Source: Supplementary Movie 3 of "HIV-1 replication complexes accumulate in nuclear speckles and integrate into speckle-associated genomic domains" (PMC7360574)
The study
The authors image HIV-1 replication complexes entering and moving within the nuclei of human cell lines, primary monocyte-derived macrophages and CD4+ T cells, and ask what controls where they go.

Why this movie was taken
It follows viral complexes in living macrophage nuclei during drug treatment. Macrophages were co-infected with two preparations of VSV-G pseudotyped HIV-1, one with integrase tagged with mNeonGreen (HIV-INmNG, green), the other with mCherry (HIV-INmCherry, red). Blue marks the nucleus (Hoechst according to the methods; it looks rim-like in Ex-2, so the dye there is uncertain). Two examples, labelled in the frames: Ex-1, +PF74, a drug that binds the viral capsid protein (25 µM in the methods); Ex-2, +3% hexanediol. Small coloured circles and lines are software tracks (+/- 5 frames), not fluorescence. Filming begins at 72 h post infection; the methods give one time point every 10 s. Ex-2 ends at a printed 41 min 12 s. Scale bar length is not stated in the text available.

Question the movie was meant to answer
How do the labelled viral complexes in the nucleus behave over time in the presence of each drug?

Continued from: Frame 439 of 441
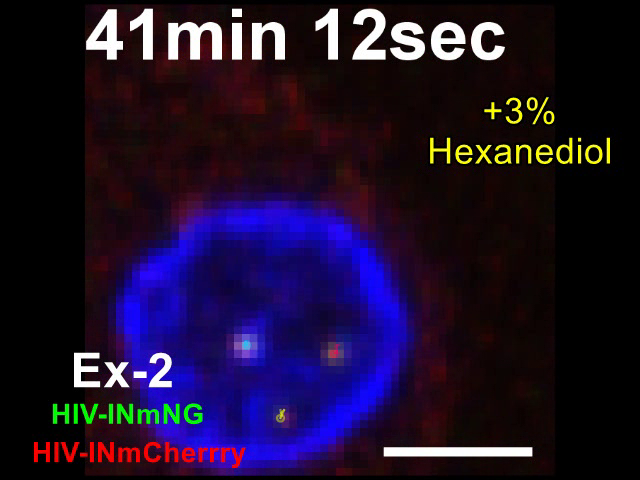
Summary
HIV-1 complexes enter the nuclei of non-dividing macrophages through nuclear pores. Other work shows that capsid–CPSF6 binding then helps carry them inward to speckles, where they can gather. Here several foci carry both integrase tags, so complexes from separate virions have probably clustered.

With PF74 (about 67 minutes, the first 32 shown twice), four complexes began inside the nucleus. Three stayed tracked throughout, moving in small tangles while the nucleus drifted and turned by about 10 degrees. The faint fourth shifted slowly on its own, then came and went near the detection limit. The brightest cluster kept both tags in one focus but dimmed by more than half, in step with a separate complex.

In the second nucleus, three complexes stayed confined for about 10 minutes without a drug label, probably a baseline. At the jump near 10 minutes all clear foci vanished, most likely through a focus and stage shift. Under the hexanediol label (10 min 12 s to 41 min 12 s), three foci became visible again, in a similar arrangement and brightness order. Their spacing shrank mostly after 24 minutes, yet two compact two-tag clusters persisted to the end.

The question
The complexes stay inside the nucleus and move slowly and locally with either drug. No visible cluster disperses, merges or leaves. For PF74, frames 1–251 show this. For hexanediol, frames 329–439 show it, with frames 252–308 as a probable baseline.

The movie answers the descriptive question fairly clearly but the drug effect only partly. The PF74 cell has no untreated comparison and its dosing time is unknown. The absence of an effect is not because PF74 always leaves complexes in place: in another movie of this study (Supplementary Movie 7, TZM-bl cells), the tracks of nuclear complexes lengthen within about a minute of PF74. Later work reports that capsid-binding drugs also move complexes out of speckles in macrophages, often as whole, still dense clusters [PMC12811339], so an intact two-tag focus does not exclude an exit before filming. The hexanediol baseline is interrupted at frame 309, so complexes can be matched only as likely. With one cell per drug, no speckle marker and track marks covering foci, subtle changes in mobility or partial loss of integrase could be missed.

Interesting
First, the hexanediol-treated nucleus draws its complexes together: all spacings fall by about 11 to 18 percent, starting around 24 minutes, and stay mostly reduced, while the height of the outline falls far less. Chromatin may have compacted, as hexanediol does in other cells [PMC7898662]; tilt or focus could contribute, and one spacing changed by a quarter before the drug label. Confidence that spacing fell is fairly high, that the drug caused it low. Imaging labelled histone and viral complexes in full 3D, with an untreated cell and a washout, would test it.

Second, complexes in the PF74 nucleus change spacing slowly and separately. While three keep nearly one rigid triangle as the nucleus turns, the faint blue-tracked complex moves about a quarter farther from the bright cluster, and later the magenta-tracked complex goes toward the cluster and partly back. This suggests that each rides on its own chromatin region. Confidence is moderate. Tracking labelled genomic loci or speckles alongside the virus, corrected for nuclear rotation, would test it.

Third, two-tag clusters outlast about 31 minutes of hexanediol. Capsid, chromatin or viral contacts may hold them, or the dose may have been ineffective; long exposure can also make condensate proteins re-aggregate [PMC8369800]. Persistence is fairly certain, its cause is not. Speckle and CPSF6 markers, plus combined PF74 and hexanediol, would separate these.

